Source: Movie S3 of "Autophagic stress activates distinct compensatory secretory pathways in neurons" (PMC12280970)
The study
The authors culture cortical neurons from wild-type mice and from mice carrying the Parkinson's disease-linked LRRK2 G2019S mutation, and study the vesicles these neurons release.

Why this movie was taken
It is the control example for live imaging of CD63, a tetraspanin used as an exosome marker; a separate movie shows a LRRK2-mutant neuron. The primary mouse neuron expresses CD63 tagged with pHluorin, a pH-sensitive GFP that is quenched in acidic compartments such as the multivesicular body and becomes visible when exposed to neutral pH outside the cell. Imaged by live TIRF microscopy, which favours signal near the coverslip. Single panel, apparently inverted greyscale (darker = more fluorescence). One frame every 5 s for about 10 min (trimmed from a 20 min recording); clock at lower left. Frames are repeated in the file (about 120 distinct). Scale bar 5 µm. Coloured circles are the authors' annotations: cyan for example events scored as exosome fusion, yellow for events scored as prolonged.

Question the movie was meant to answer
Does CD63-pHluorin signal change at the surface of a control neuron, and if so where, how often and for how long?

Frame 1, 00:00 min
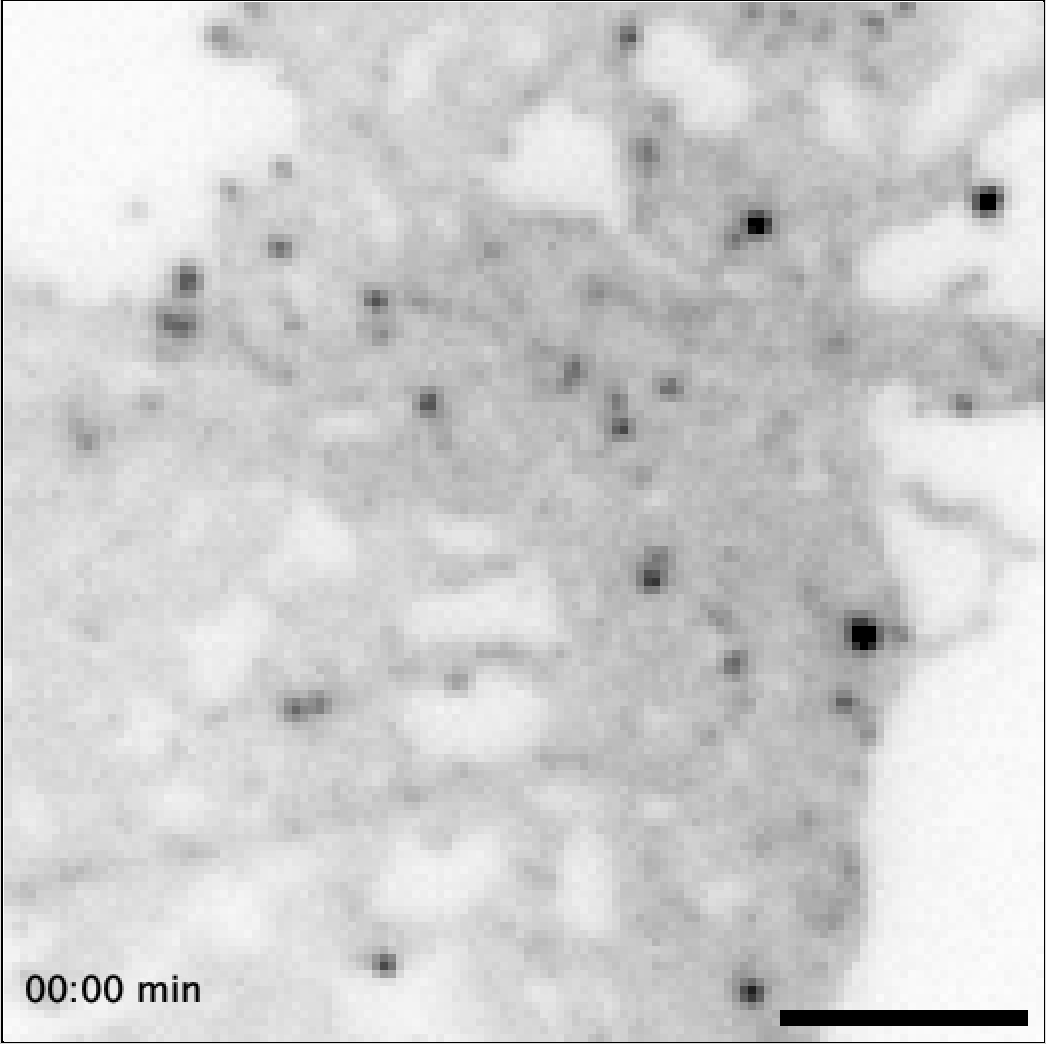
This neuron carries CD63, a tetraspanin of late endosomes and multivesicular bodies (MVBs), tagged with pHluorin. In the usual design the tag sits in a loop that faces the acidic MVB lumen and is quenched there. Inward budding of the MVB membrane packs CD63 into intraluminal vesicles. Most MVBs go on to lysosomes, but some fuse with the plasma membrane and release those vesicles as exosomes. Fusion neutralises the lumen, so CD63 should light up abruptly at one spot, then fade as vesicles diffuse away, CD63 spreads in the membrane, or endocytosis re-acidifies it. A spot that persists could mean vesicles held at the surface or a slowly closing pore. This control sets the baseline for the LRRK2 G2019S neuron; LRRK2 phosphorylates Rab GTPases that govern endolysosomal traffic.

At the start, the neuron already has CD63 at neutral pH over much of its adherent membrane, seen as a diffuse haze with thin processes at its margin. The pale gaps within it are probably membrane lifted beyond the evanescent field. About twenty compact puncta stand out, a few very intense. They could be earlier fusion sites, retained exosomes, CD63-rich membrane clusters or weakly acidic endosomes; without a seen onset, none counts as a fusion event.

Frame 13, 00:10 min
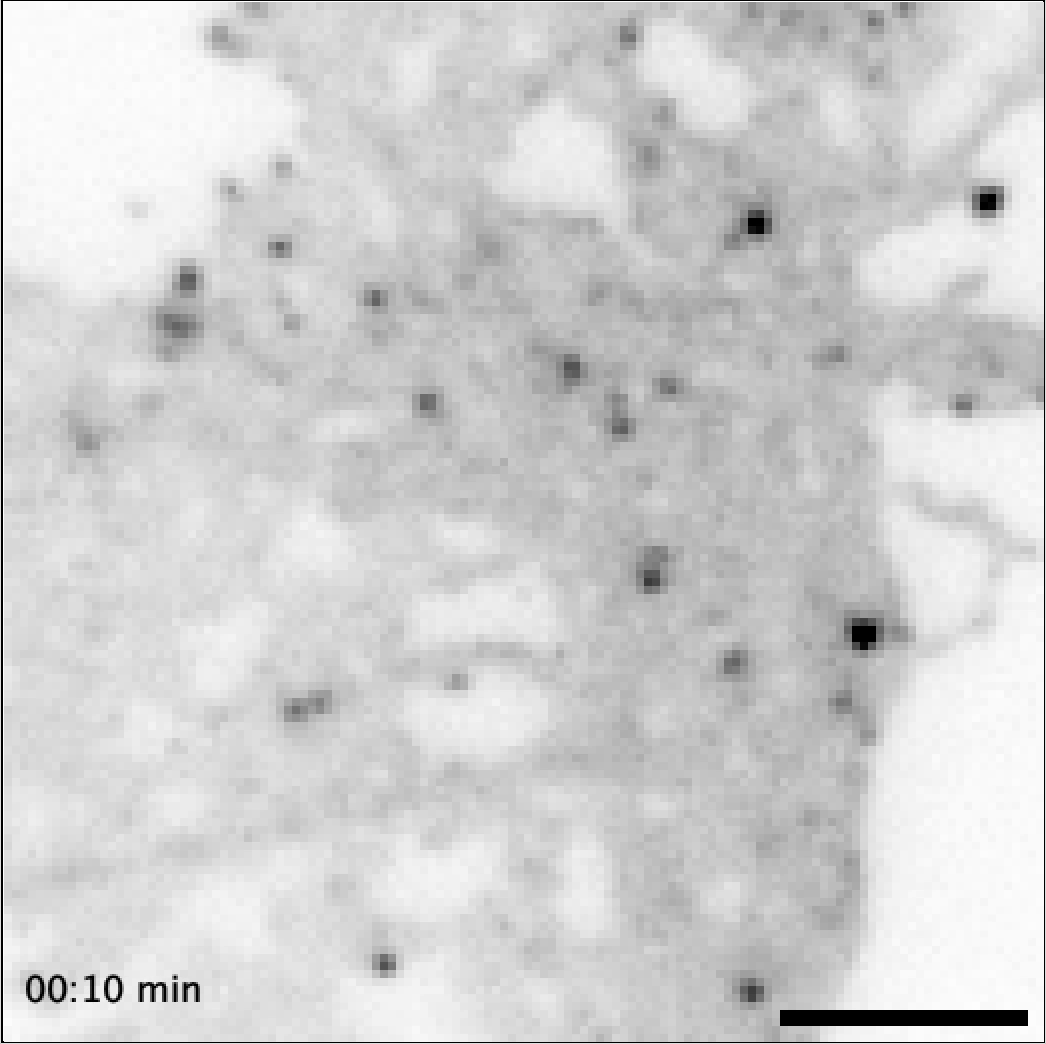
The neuron shows no clear MVB fusion in these 10 s: no intense new spot appears, and the brightest CD63 puncta keep their positions and intensity. Their persistence argues against very brief release flashes. It fits CD63 held in place, perhaps as tethered exosomes or stable membrane clusters, though near-neutral endosomes parked at the membrane would look the same.

Fainter CD63 structures are less stable. One existing punctum in the middle of the adherent area changes little by 5 s, then becomes moderately brighter and more compact by 10 s. This could be a small neutralisation, but CD63 gathering locally or an already fluorescent endosome moving deeper into the evanescent field would do the same, so it is only a candidate until its later course is seen. A weak companion of a punctum toward the upper-left margin fades, probably by moving out of the field, dispersing or re-acidifying.

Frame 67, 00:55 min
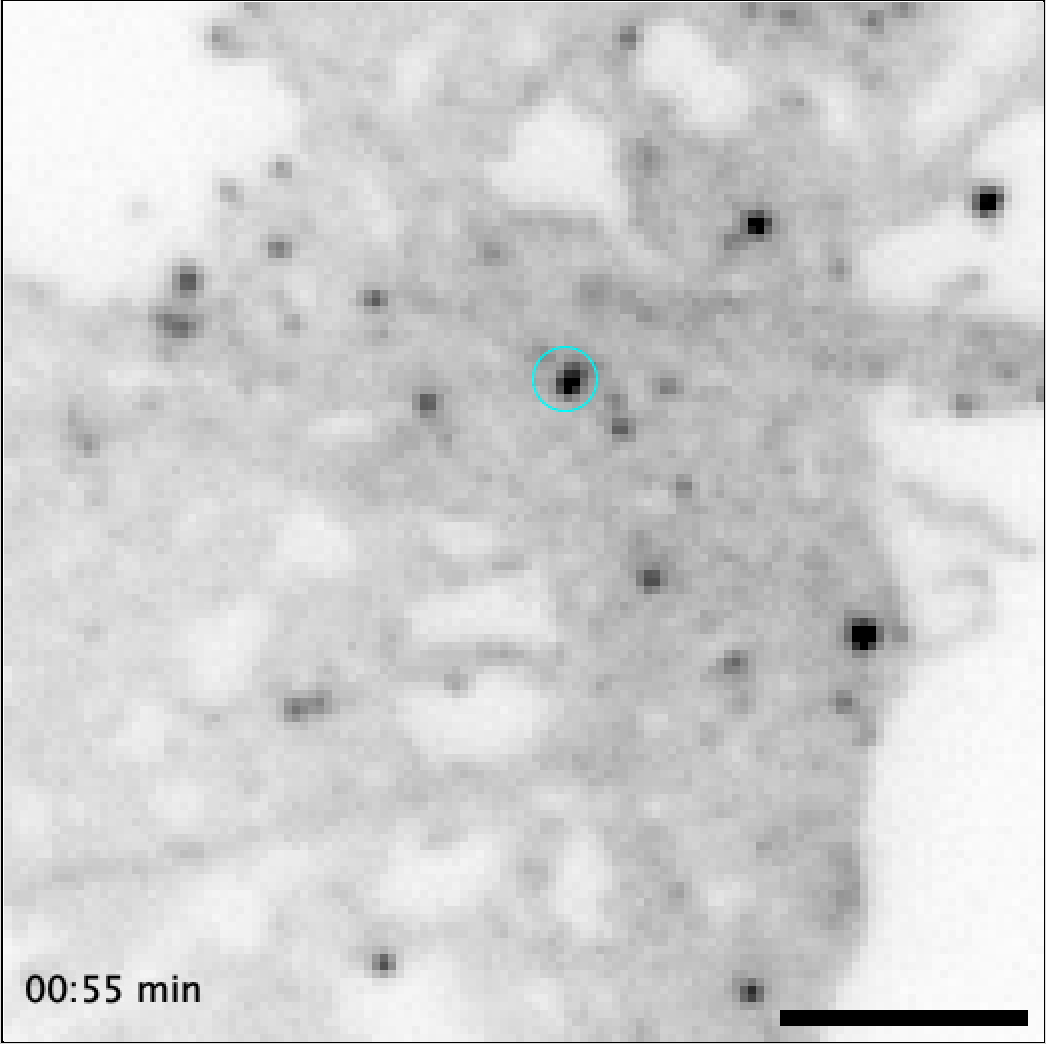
The neuron now probably fuses an MVB with its plasma membrane, the first convincing candidate of the movie and one the authors score as exosome fusion. A CD63 punctum in the centre of the adherent area builds up to nearly twice its starting signal by 25 s, then falls back only partly by 40 s, so CD63 was already at near-neutral pH here before the event. Between 40 and 45 s it jumps within one frame to about 1.7 times the 40 s level and 1.4 times the 25 s peak. That step fits a pore opening and neutralising an acidic lumen, but it is modest, so a neutral endosome moving closer to the coverslip is a real alternative.

The flare sits about 0.3 µm to one side of the earlier punctum. A neighbouring quenched MVB may have fused beside CD63 already present, or the same organelle may have shifted. CD63 stays intense and compact at 55 s, without a clear spreading halo, suggesting that some cargo remains at the site.

Elsewhere, the brightest puncta persist, while a faint one appears and shifts slightly, more like trafficking than fusion.

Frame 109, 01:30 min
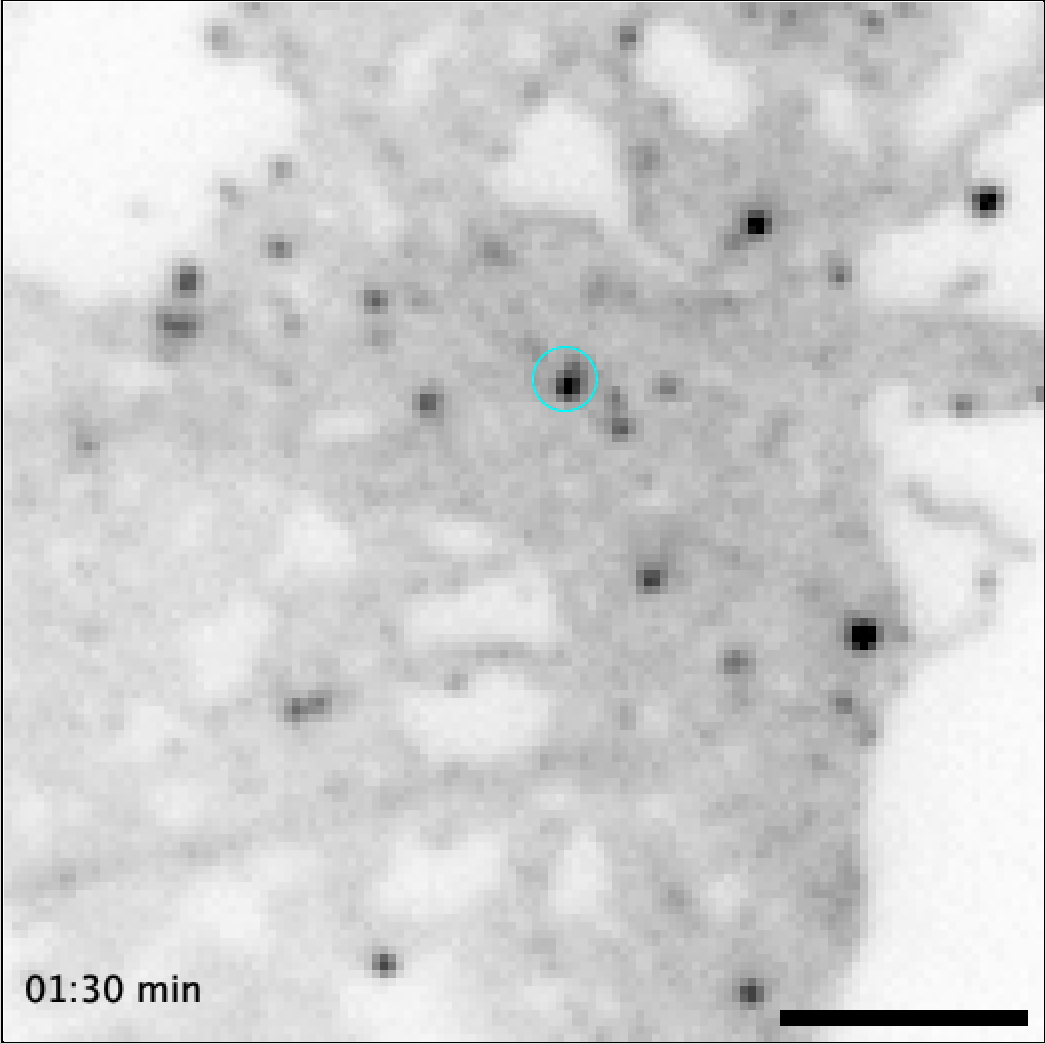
The neuron keeps most of the CD63 at the probable fusion site about 45 s after the flare. CD63 dips by about 30% in one frame at 01:00 but has largely recovered by 01:05, then fluctuates as a compact, slightly elongated core and still holds about 80% of its initial level at 01:30. A dip that recovers is not loss of cargo; movement in depth through the evanescent field is more likely. The slow overall decline could reflect a few vesicles or some membrane CD63 leaving while the rest stays as tethered exosomes, a clustered membrane patch or an incompletely collapsed MVB. Complete, rapid re-acidification is unlikely, because it would quench the signal.

Lower in the adherent area, a weak, diffuse CD63 patch lies beside a stable punctum around 01:05 to 01:10 and then largely fades. This could be a small release spreading in the membrane, but an endosome briefly entering the evanescent field is equally plausible. A faint punctum above it disappears by 01:05, more likely through trafficking or dispersal.

Beyond the right margin, a thin process that had curled away from its neighbour reaches it again by about 01:05, so these filopodium-like extensions are motile. The neuron shows no second flare comparable to the first.

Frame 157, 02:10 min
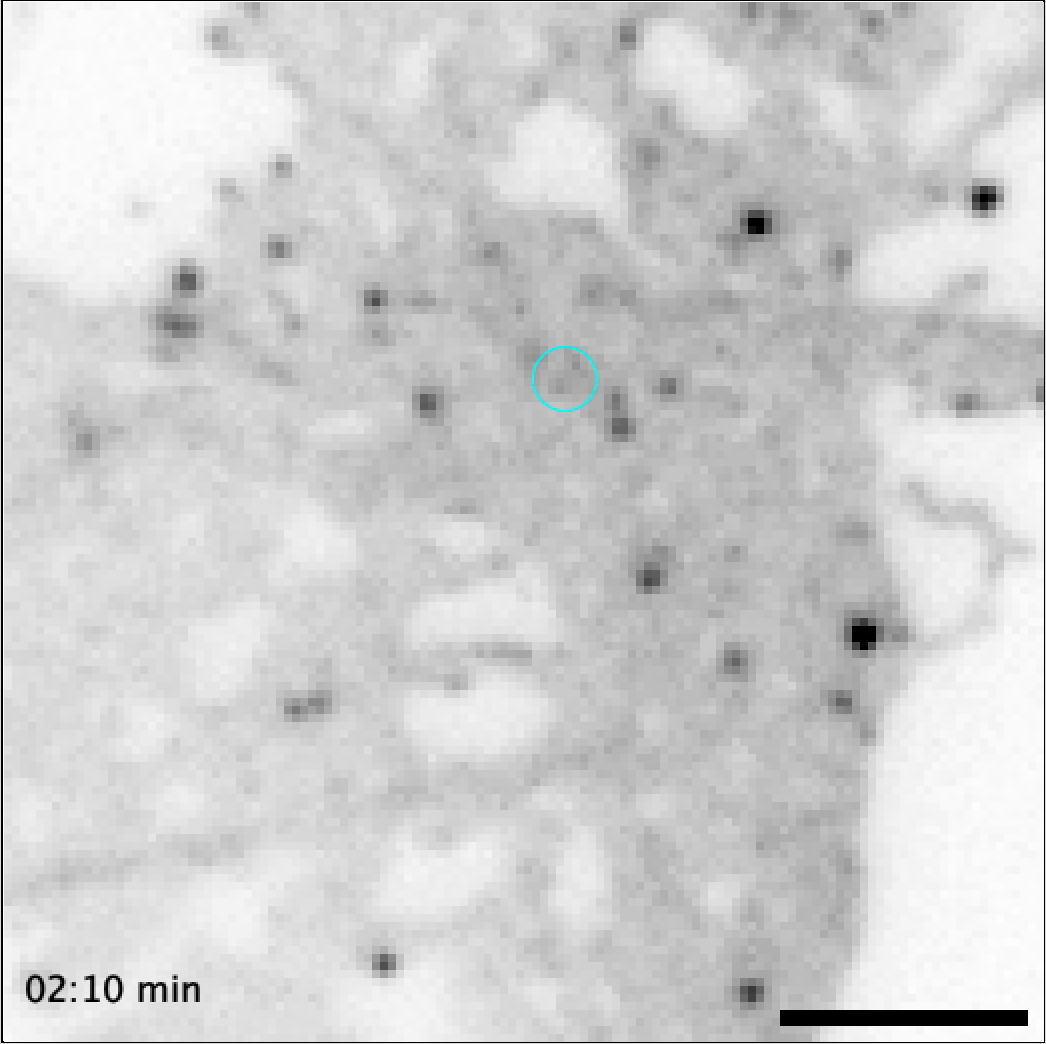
The neuron abruptly loses the CD63 held at the probable fusion site. The compact core declines slowly but is still bright at 02:05, then falls almost to the level of the surrounding membrane within one frame by 02:10, ending a signal that lasted 80 to 90 s. Neighbouring puncta persist, so neither bleaching nor a focus change explains the loss. In HeLa cells, candidate MVB fusions reported by CD63-pHluorin last about 107 s on average (PMC5839777), so this duration is typical of events scored that way.

A slow decline with a sudden end argues against CD63 simply spreading from an open patch of plasma membrane. The retained cargo more likely left as a unit: a cluster of tethered exosomes may have detached into the medium, or the neuron may have pulled the structure inward, beyond the evanescent field. Delayed pore closure and re-acidification could also quench it, although it would have to be fast. The movie cannot tell secretion from retrieval, as no departing particle is seen.

Elsewhere, a weak punctum near the upper-right margin fades and partly returns, more like trafficking than fusion, and no second flare occurs.

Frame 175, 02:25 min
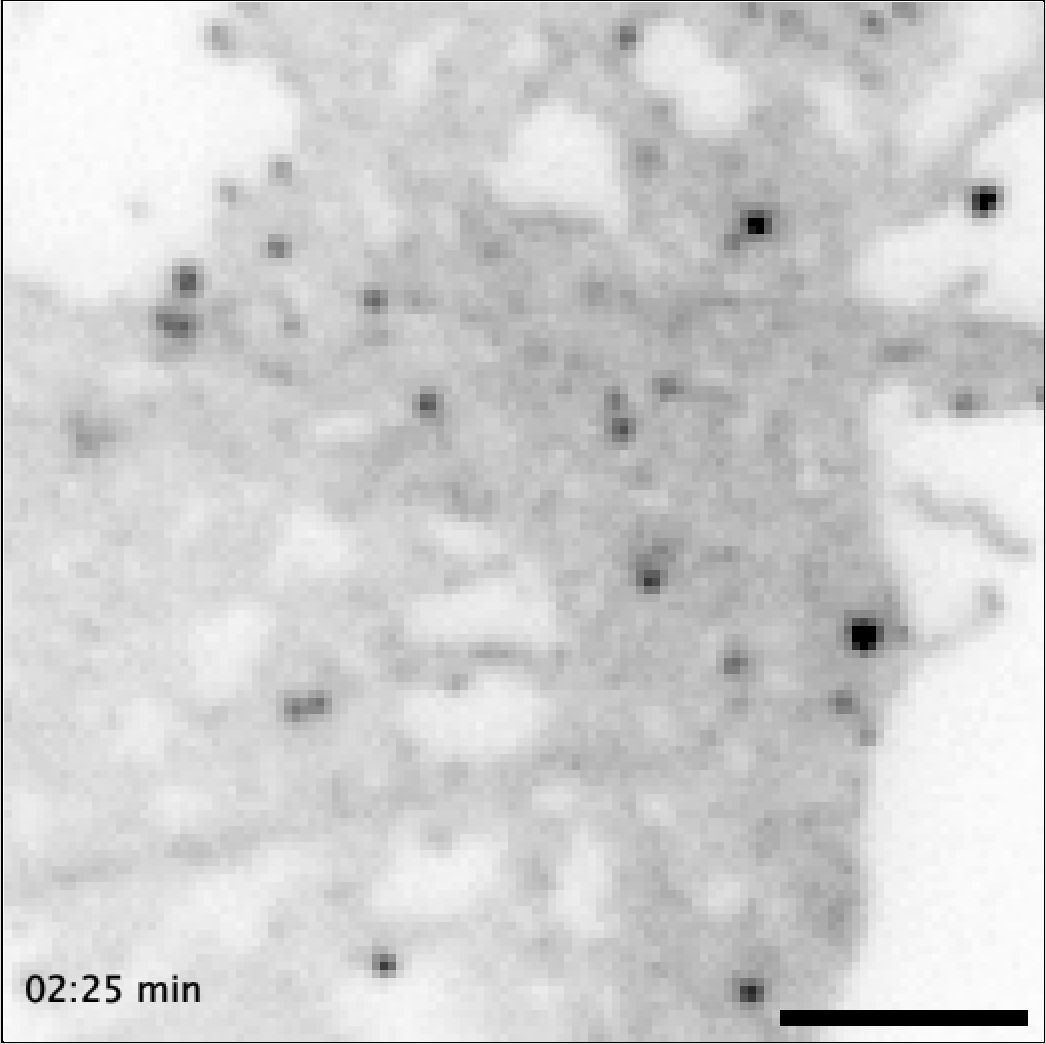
The neuron does not restore CD63 at the probable fusion site: through 02:25 the spot stays close to the level of the surrounding membrane. This makes a brief dip out of the evanescent field less likely, but still fits detachment of exosomes, lasting retrieval or re-acidification. Nearby puncta persist.

About 1 µm away, a faint CD63 patch already present at 02:10 sharpens into a moderate punctum at 02:15 and is weak again by 02:20. This could be a small, brief release, but it is far dimmer than the first flare and lasts a single frame. An endosome briefly nearing the membrane explains it equally well, and so could part of the lost cargo passing sideways, although no path connects the two sites.

Beyond the right margin, a thin process that had reached its neighbour at 02:10 is about 1 µm shorter by 02:20, leaving a gap between them. A small CD63 spot sits near its free end at 02:15 and is weak by 02:20. The neuron has probably retracted or lost this contact, so the spot's change reads as movement of process and cargo, not fusion. The weak punctum near the upper-right margin is lost by 02:15, more like trafficking.

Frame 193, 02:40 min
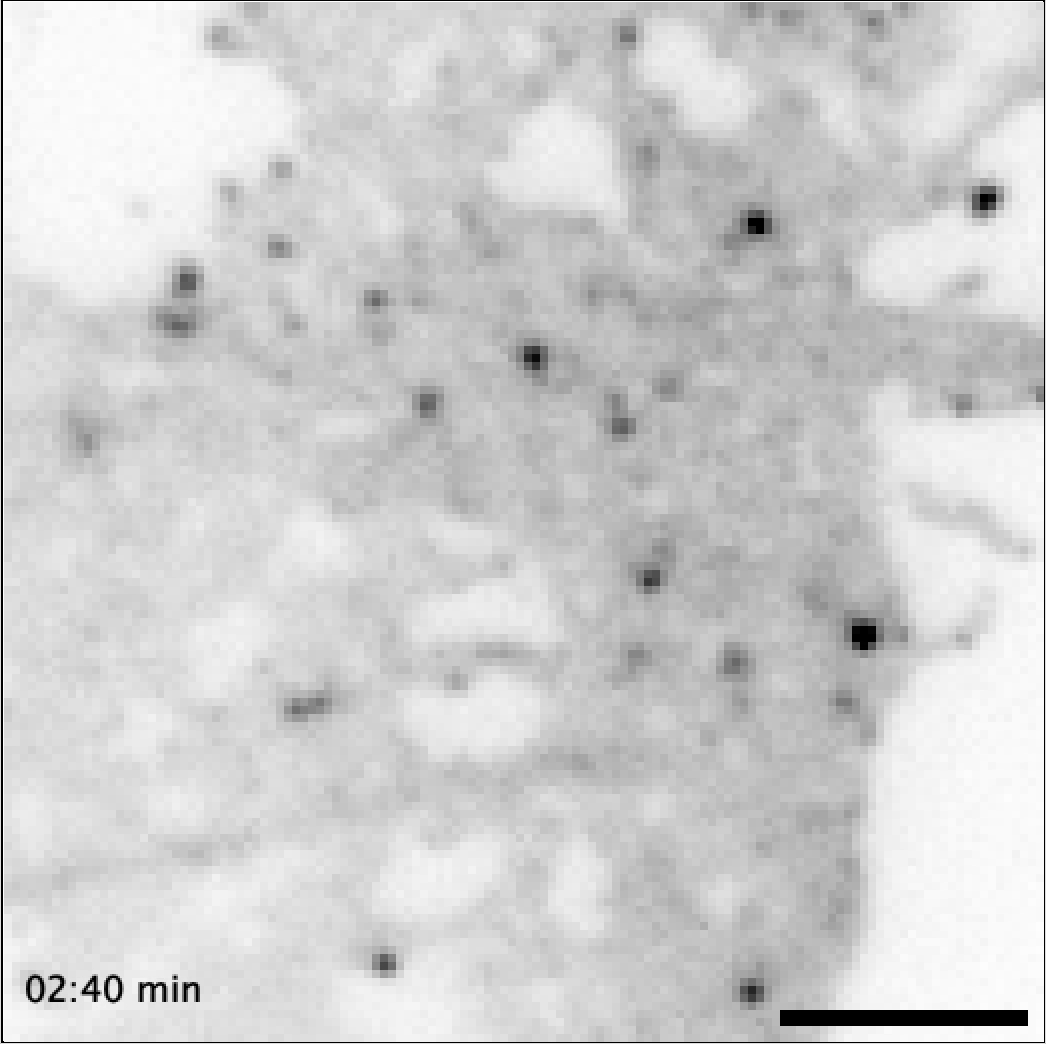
The neuron may fuse a second MVB with its plasma membrane, in the upper middle of the adherent area. CD63 there is only a vague patch at 02:25 and a faint, slightly elongated spot by 02:35. It then jumps within one frame to an intense, compact punctum at 02:40, while neighbouring puncta hardly change. That local, abrupt rise fits a pore opening and neutralising the MVB lumen.

The site is not new, however: it lies within about 0.2 µm of the moderate punctum that appeared for one frame at 02:15. CD63 bright enough to be seen there 25 s earlier suggests a structure that was already near neutral and moves in depth, although a docked MVB opening its pore briefly and then more fully would look the same. The faint spot at 02:35 could be either of these, or CD63 already in the membrane. Weak signal extends from one side of the flare; this may be CD63 starting to spread, though the earlier spot was also elongated. Whether cargo is released or held depends on how the signal decays.

A weak punctum near the upper-right margin appears at 02:30 and fades, more like trafficking.

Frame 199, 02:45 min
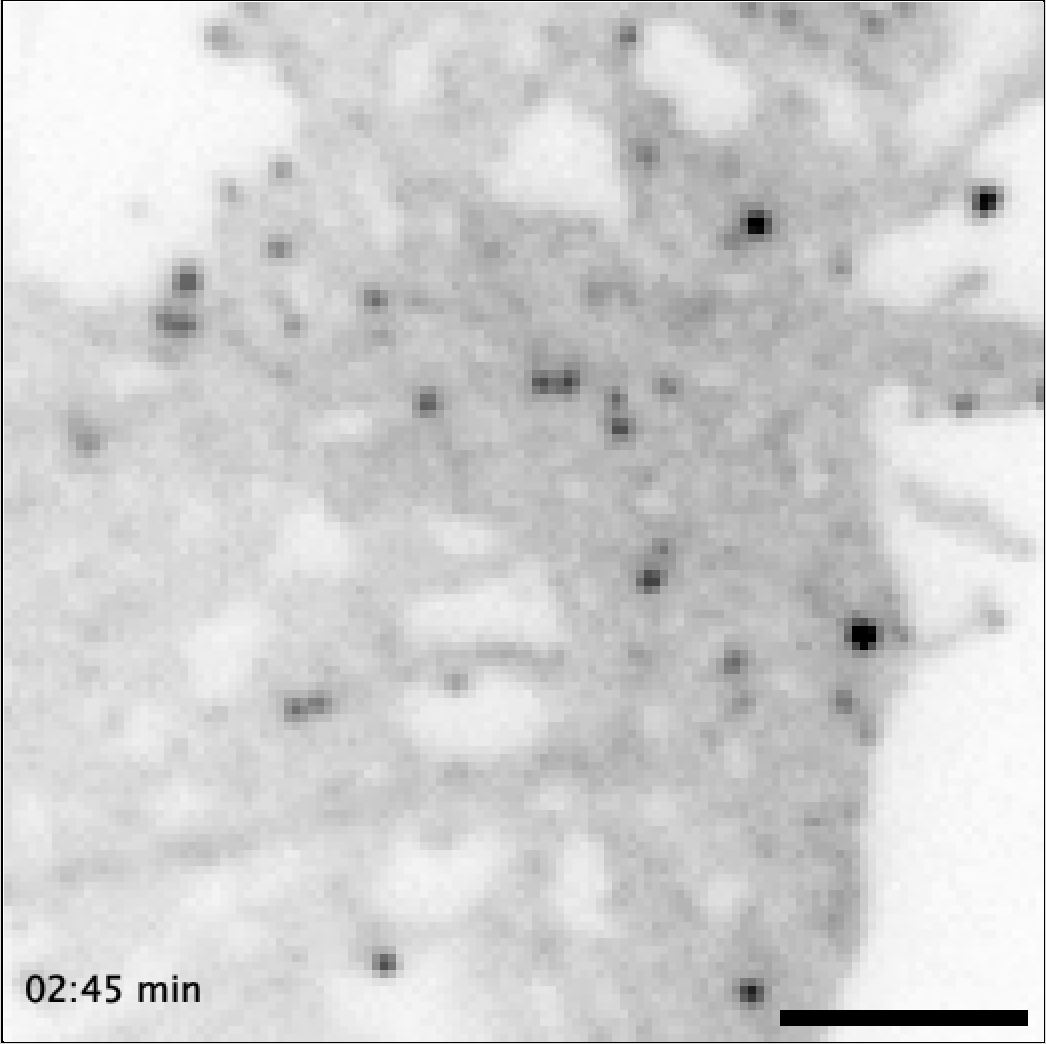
The neuron's newly lit CD63 does not stay put: within 5 s the intense spot at the second candidate site is gone. In its place, about 0.5 to 0.8 µm away, are two dimmer puncta roughly 0.5 µm apart with signal between them. The right-hand one lies, within resolution, where the first probable fusion held CD63 until 02:05. Neighbouring puncta hold their places, so this is not drift.

CD63 simply diffusing in the plasma membrane should form a fading halo, not two compact spots. If an MVB did fuse, its exosomes may be dispersing as two clusters in the narrow gap beneath the cell, probably slowed by adhesion, since free vesicles would travel much farther in 5 s.

The movement weakens the case for fusion: a near-neutral endosome could have entered the evanescent field, then moved and stretched or divided. Separate structures would look similar, and the reuse of the first site favours this for the right-hand punctum: it may be CD63 that had stayed there unseen, quenched or too deep, and is now visible again.

